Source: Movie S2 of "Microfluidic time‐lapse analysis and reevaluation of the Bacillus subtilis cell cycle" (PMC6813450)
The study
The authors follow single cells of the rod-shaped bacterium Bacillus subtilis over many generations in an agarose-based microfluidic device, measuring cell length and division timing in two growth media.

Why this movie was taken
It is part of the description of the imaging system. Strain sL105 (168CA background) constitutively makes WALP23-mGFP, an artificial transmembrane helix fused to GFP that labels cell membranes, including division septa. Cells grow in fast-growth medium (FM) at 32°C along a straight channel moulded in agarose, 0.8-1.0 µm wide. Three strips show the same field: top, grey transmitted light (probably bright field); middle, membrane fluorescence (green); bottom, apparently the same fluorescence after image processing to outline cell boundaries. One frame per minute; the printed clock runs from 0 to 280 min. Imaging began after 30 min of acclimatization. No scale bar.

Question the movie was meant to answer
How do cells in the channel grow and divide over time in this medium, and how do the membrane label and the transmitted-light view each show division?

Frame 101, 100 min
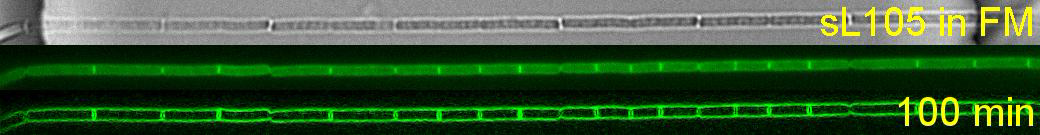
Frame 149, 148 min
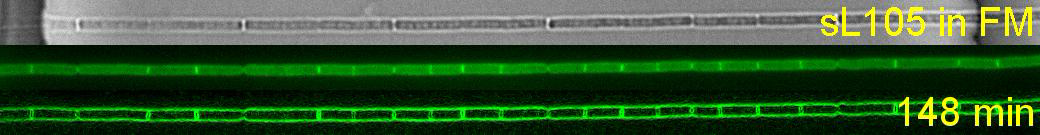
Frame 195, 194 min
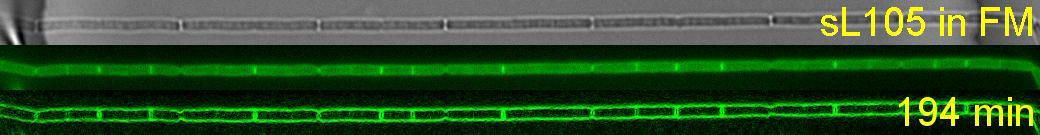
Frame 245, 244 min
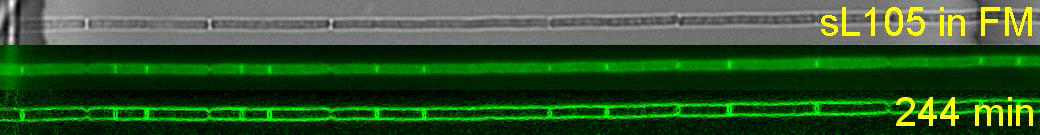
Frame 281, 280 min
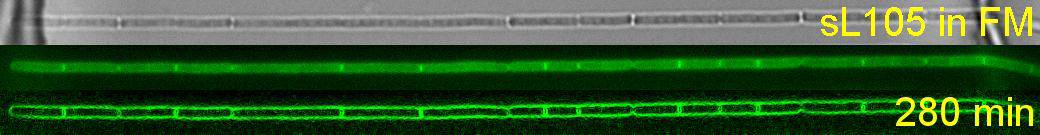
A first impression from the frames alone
One lineage misplaces and delays septa over successive cycles, producing an overlong compartment. Seen: at 194 min an older septum splits a group about 40:60. Following that septum by position, it appears to become the bounded junction near mid-channel at 240 min. The compartment just behind it, apparently from the shorter side, reaches about twice the length of dividing neighbours by 244 min. It gains a septum about a third of the way from its forward end at 248-250 min and another at about 270 min, leaving three unequal compartments. Established: nucleoid occlusion and the Min system normally keep B. subtilis septa at midcell. Inference: off-centre placement and delay recur in related cells, so a condition such as delayed chromosome segregation, poor FtsZ ring assembly or an abnormal nucleoid layout may be passed on. Side-wall growth continued normally, so elongation and septation were uncoupled here. The link between the 194 min and 244 min events is my tracing from sampled frames and is moderately secure.

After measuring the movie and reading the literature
An overlong bacterial family that divides off-centre
In one family of bacteria, a late division was followed by about 85 minutes in which the overlong members mostly cut off one shorter piece instead of splitting in half, while their ordinary-length relatives divided close to the middle.

Two limits come first. There is no nucleoid, FtsZ or DNA-damage label, so the cause is untested. And this is one family in one channel: both other movies are slow medium and were tracked too poorly to use.

The observation holds. The off-centre septum of 194 min is one unbroken line from its appearance at 183 min to the nearly stationary junction at 240 min, so the first reader's link is correct. The cell that made it was born at ordinary length but took 39 min to divide (median 24) and reached 112 pixels (median 71). Its shorter daughter was also late (34 min), and that cell's forward daughter became the overlong compartment: 142 pixels at its 250-min division, after 33 min, about a third from the forward end. The 95-pixel rear piece divided at 268 min. No earlier septum was found, and growth rate was normal, so septation lagged while elongation went on.

The interpretation is only partly supported. Strongly off-centre septa are concentrated in this clade (7 of 17 divisions against 5 of 82), but so is length: 7 of 7 divisions over 105 pixels are there. Among divisions at or below 90 pixels, 0 of 9 in the clade were strongly offset, against 5 of 79 outside. Outside the clade, division length passed from mother to daughter (rho 0.42, 62 pairs), whereas lateness and offset did not. Late divisions were not significantly enriched (3 of 17 against 5 of 73, p=0.17), nor were late mother-daughter pairs (2, permutation p=0.10). So inherited length, plus chance delays, is the simpler account. Against it: two rear-branch cells were 9-12 min later than the paper's trend predicts, offsets within the clade are weakly correlated (p=0.09), and two of eight short pieces were not near the usual 40-47 pixels. An inherited delay is weakened, not excluded.

The source paper reports the substance: unusually long cells in fast medium "almost always divided well off center", and long cells give long daughters (Figs 4d-f, 5b). Five of the clade's eight long births match Fig 2c points under one scale and a roughly five-minute shift (1 of 300 shuffles did as well), so they are probably plotted; three do not match. Similar long births occur in Fig 2c when this field had none. All figures were opened. Work on E. coli describes division at unit spacing in long cells and repeated budding of normal-sized cells.

What remains new is only the chain followed cell by cell. The decisive test is nucleoid and FtsZ labels in late and on-time branches matched for birth length.

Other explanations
(a) Inherited division or chromosome defect, or damage passed on. FOR: three late divisions in direct line (39, 34, 33 min); 2 late-to-late mother-daughter pairs. AGAINST: such pairs are not more than chance (permutation p=0.10), late divisions are not significantly enriched (3 of 17 against 5 of 73, p=0.17), 0 of 9 ordinary-length clade divisions are strongly offset, growth is normal. The test is weak: only one late mother outside the clade has a tracked daughter. About 0.25, mainly for the rear branch.
(b) Light damage. FOR: late in the movie. AGAINST: 20 other divisions after 183 min have median 24 min and 1 offset >0.08; the paper reports equal growth rates without fluorescence and no change of asymmetry with time. No dose series to test it here. About 0.05; overlaps with (a).
(c) Missed septum or tracing error: tracks continuous, interior band absent. Below 0.03.
(d) Sporulation-type asymmetric division: rich medium and septa at 0.28-0.42 argue against; no sporulation marker. Below 0.02.

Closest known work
Nearest: PMC6813450 (source, opened): same strain, medium and phenomenon, probably these events. Left as new: only the cell-by-cell chain.
PMC6018433 (opened): E. coli-based model and experiment; long cells with division sites at unit spacing, unequal division, recovery over generations, said to apply to wild-type subpopulations. Differs in organism and lack of B. subtilis septum tracking.
PMC9839882 (opened): antibiotic-treated E. coli filaments repeatedly bud normal-sized cells near the tips. Differs in drug stress and much longer filaments.
PMC3310732 (opened): B. subtilis potential sites at mid and quarter cell; long min noc mutants have regularly spaced FtsZ. Mutants.
PMC7858058 (opened in passages): wild-type B. subtilis in channels divides mostly at the middle; passages read describe no long-cell lineage.
PMC8594374: abstract only.

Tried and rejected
First script failed. Hidden-septum search negative, with flanking septa as positive control. Slow-medium tracking discarded. Length-offset correlation over all 99 divisions is weak (rho 0.28, p=0.006) and confounded with the clade. Claim of an inherited delay tested by permutation and not supported (p=0.10). My earlier statement that forward-branch cells were simply not late was narrowed: it holds by the paper's line, not by this movie's extrapolated trend. Eight literature searches; the classic E. coli filament study was not found among open papers.

